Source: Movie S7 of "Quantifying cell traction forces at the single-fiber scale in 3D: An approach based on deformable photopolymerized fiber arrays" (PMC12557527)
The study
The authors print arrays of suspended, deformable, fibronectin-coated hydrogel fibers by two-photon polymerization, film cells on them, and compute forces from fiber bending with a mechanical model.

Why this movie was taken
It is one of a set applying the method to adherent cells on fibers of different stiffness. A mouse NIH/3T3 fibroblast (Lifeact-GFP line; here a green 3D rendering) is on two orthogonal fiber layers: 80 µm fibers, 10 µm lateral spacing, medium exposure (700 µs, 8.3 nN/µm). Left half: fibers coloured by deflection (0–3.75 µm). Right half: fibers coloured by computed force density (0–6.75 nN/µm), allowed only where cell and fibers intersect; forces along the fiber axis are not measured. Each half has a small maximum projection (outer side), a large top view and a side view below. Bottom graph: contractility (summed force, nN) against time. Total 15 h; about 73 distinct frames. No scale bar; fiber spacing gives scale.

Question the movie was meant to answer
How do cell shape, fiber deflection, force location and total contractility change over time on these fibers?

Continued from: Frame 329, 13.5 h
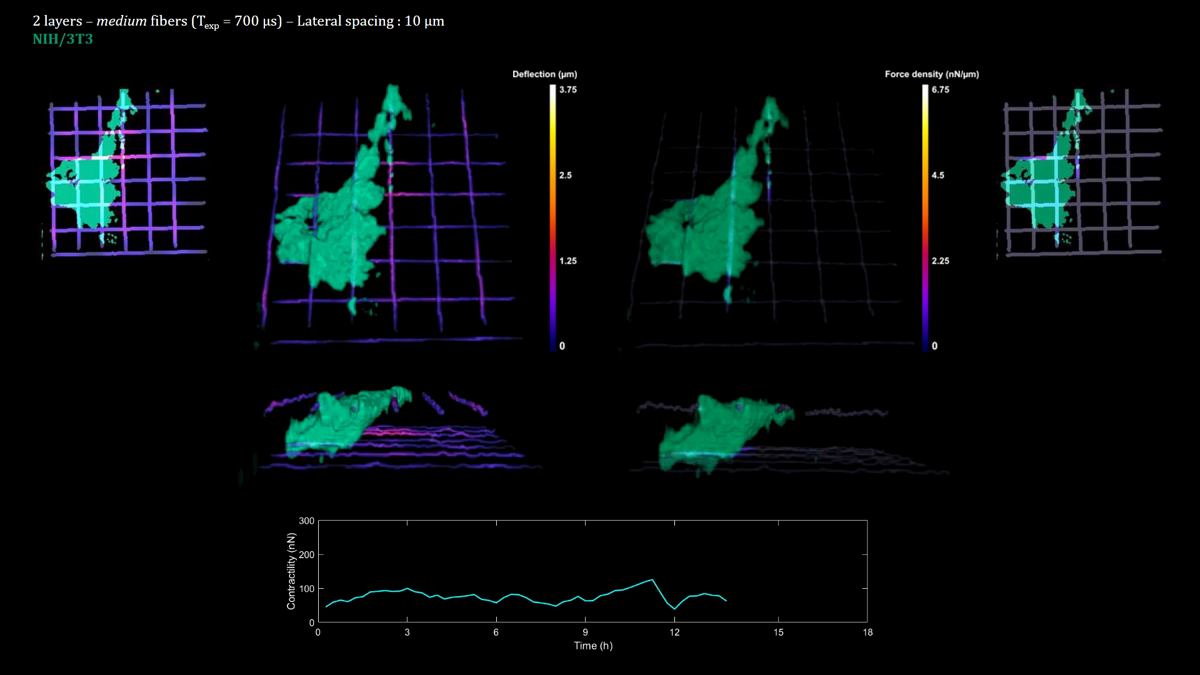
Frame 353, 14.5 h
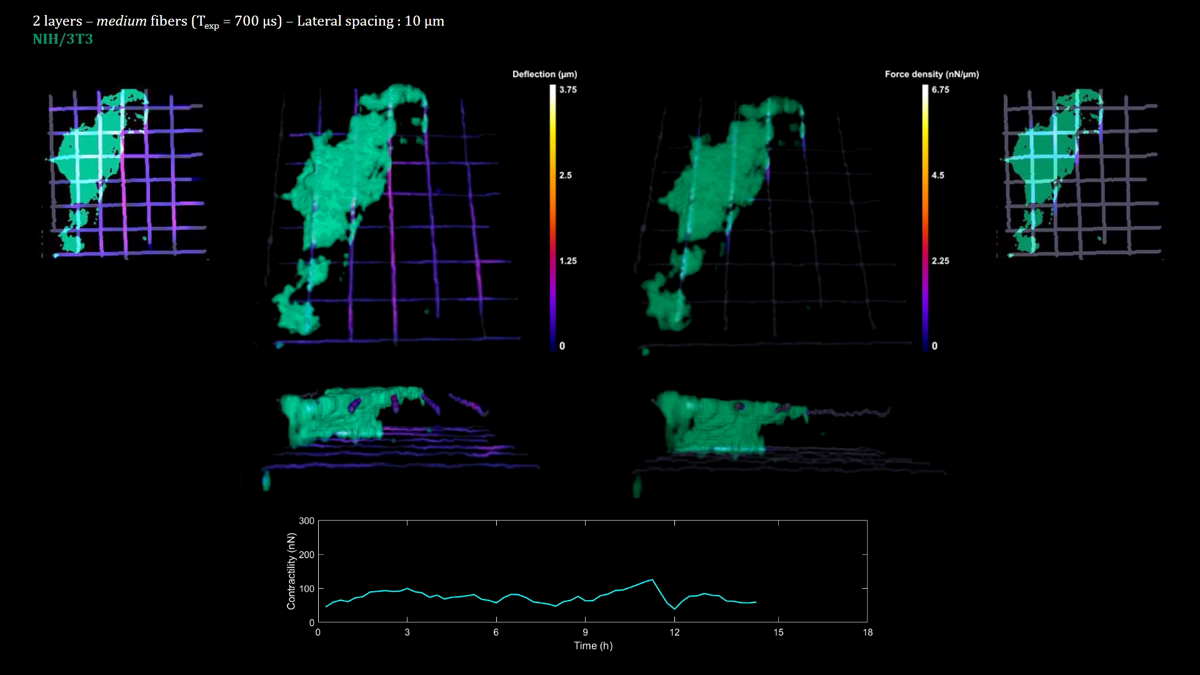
The fibroblast spreads toward the end it had vacated at 13.5 h, then reverses and pulls its body toward the tail, with no net gain in tension. Patches appear ahead of the body by 13.8 h and become a broad, looped sheet by 14.3 h. Within about 15 minutes most of that sheet is gone, leaving a chain of actin pieces along an upper fiber, while the body shifts about two spacings toward the tail.

I treated that tail as a rear remnant at 13.5 h, but it was the lasting hold. Its fiber bent to roughly 1.5–2 µm, with 2–3 nN/µm at the tip, and by 14.5 h the tip has become a hooked lobe reaching the next upper fiber. The tail's fiber then relaxes to about 1 µm, probably as load spreads.

Feet on the lower layer keep changing, ending as a broad base. Contractility stays near 60 nN for an hour, so slow loading of new contacts no longer explains the drop well; weaker myosin activity or unmeasured axial pull may contribute.

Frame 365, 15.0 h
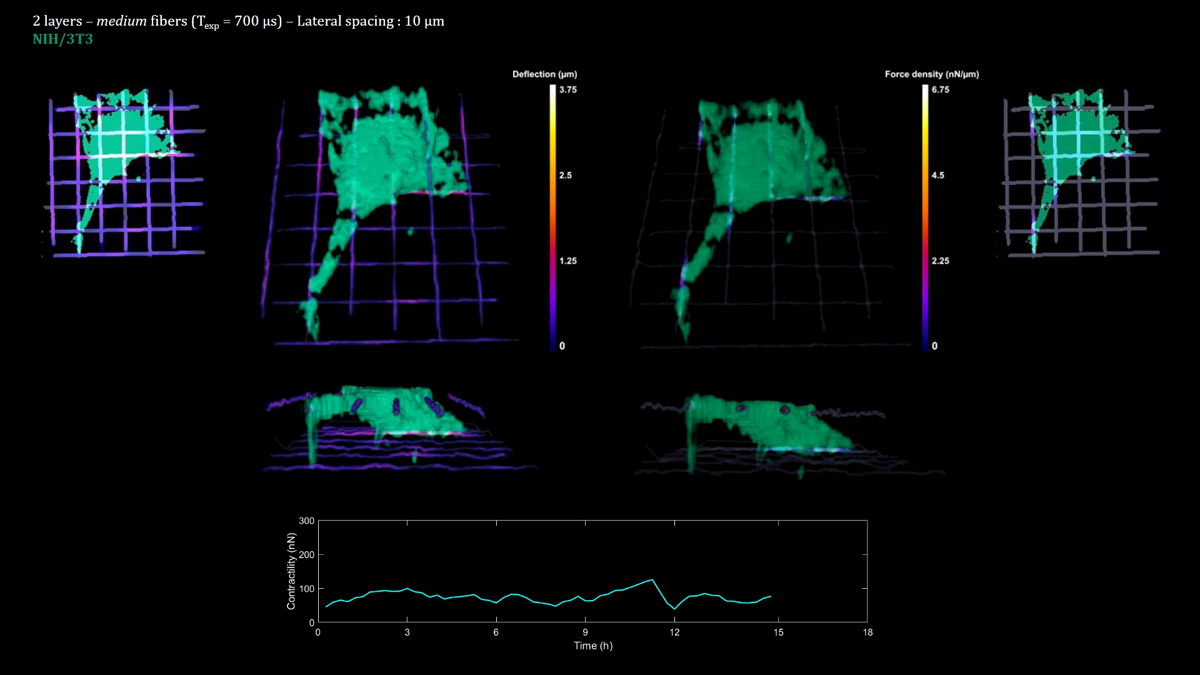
The fibroblast completes another sideways step, toward the flank its hooked lobe had reached, and partly recovers its tension as the movie ends. At 14.8 h it still sends two short processes toward the opposite flank; by 15.0 h these are gone and the body has moved about one spacing the other way. It is now a broad, nearly square sheet, with a patchy actin band beyond it across four upper fibers.

The leading corner slopes to the lower layer and bends a lower fiber by about 1.3–1.4 µm, with force along the contact, suggesting new adhesions under actomyosin load. Behind, the actin chain thins to fragments, then appears as a nearly continuous tail crossing to the next upper fiber, with force where it meets it. Thin actin probably linked those pieces. In side view a slender column drops from the tail's far end toward the lower layer, so the tail may also keep a foot there.

Contractility climbs from about 60 to 77 nN, so the earlier plateau was temporary and slow loading remains plausible. After 15 hours, this cell is still exchanging anchors rather than settling.

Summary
An NIH/3T3 fibroblast grips fibronectin-coated fibers in two layers, and its pull bends them. Actin (Lifeact-GFP) extends processes along the fibers; integrin adhesions and myosin II, not labelled here, probably transmit and generate the force. The cell began compact (0 h), spread along two upper fibers by 2 h, then tried sideways bridges along lower fibers, dropping them by 5 and 8 h. After regaining the lower layer (8.2–8.5 h), it stepped sideways by turning an arm into its new body site (9.3 h). From 7.8 to 11 h contractility climbed from about 50 to 125 nN as the cell loaded several anchors, including one strongly bent lower fiber. It then fell to about 40 nN by 11.7 h; the fall began before that anchor let go and continued through its loss. Recovery to about 80 nN came with lengthwise spreading and held as the cell became a strip (12.5 h). Further steps followed, with a plateau near 60 nN, and the cell ended as a broad sheet at 77 nN (15 h), still exchanging anchors.

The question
The movie answers partly. Shape never settles: compact (0 h), tapered across three fibers (8.0 h), broad-based (10.5 h), strip (12.5 h), sheet with tail (15.0 h). Projected area still roughly triples, from about 300 to 1000 µm². Deflection on pulled fibers is usually 1–2 µm, with peaks of about 2.5–3 µm at 0.5–1.0 and 3.0 h and 3 µm or more at 10.8–11.0 and 12.2 h. Force sits mainly at flanks, process tips and lower-layer feet, and moves with them (10.5, 15.0 h). Contractility ranges from about 40 to 125 nN without steady growth, and its changes do not track changes in area. Limits are unmeasured axial pull, uncertain fits near fiber ends, missing lower fibers at 12.5 h, and a background on cell-free fibers of up to about 1 µm, occasionally 2 µm. The study's single 3T3 cells on softer and stiffer fibers also fluctuate widely, reaching about 170–185 nN, so one cell per stiffness cannot show a stiffness effect.

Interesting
First, slender processes often preceded body steps (8.5–9.3, 10.5–10.8, 13.3–13.5 h), but others were dropped (5.0, 8.0 h). On other suspended fibers, thin lateral strands of fibroblastic cells, NIH/3T3 included, catch neighbouring fibers and some fill into force-bearing sheets within minutes [PMC7374753], too fast for 15-minute sampling. Adhesion loading might decide which become footholds. I am fairly sure of the sequence, unsure of the cause. Imaging paxillin or vinculin at short intervals while laser-cutting individual processes would test it.

Second, tension grew over about three hours and collapsed within one. At the peak a single hot spot carried roughly 50 of 125 nN, so a few adhesions may hold much of the load, but it lay near a fiber end and the first third of the fall came while it still held, so confidence is moderate. Cutting that contact and checking the fit against calibrated loads near fiber ends would separate these readings.

Third, the triangle-to-strip change (12.2–12.5 h) left contractility near 80 nN. The cell may regulate total tension, or axial pull and missing fibers may hide a change. Confidence is low. Fiducial beads on fibers, a myosin reporter and blebbistatin in many cells would help.

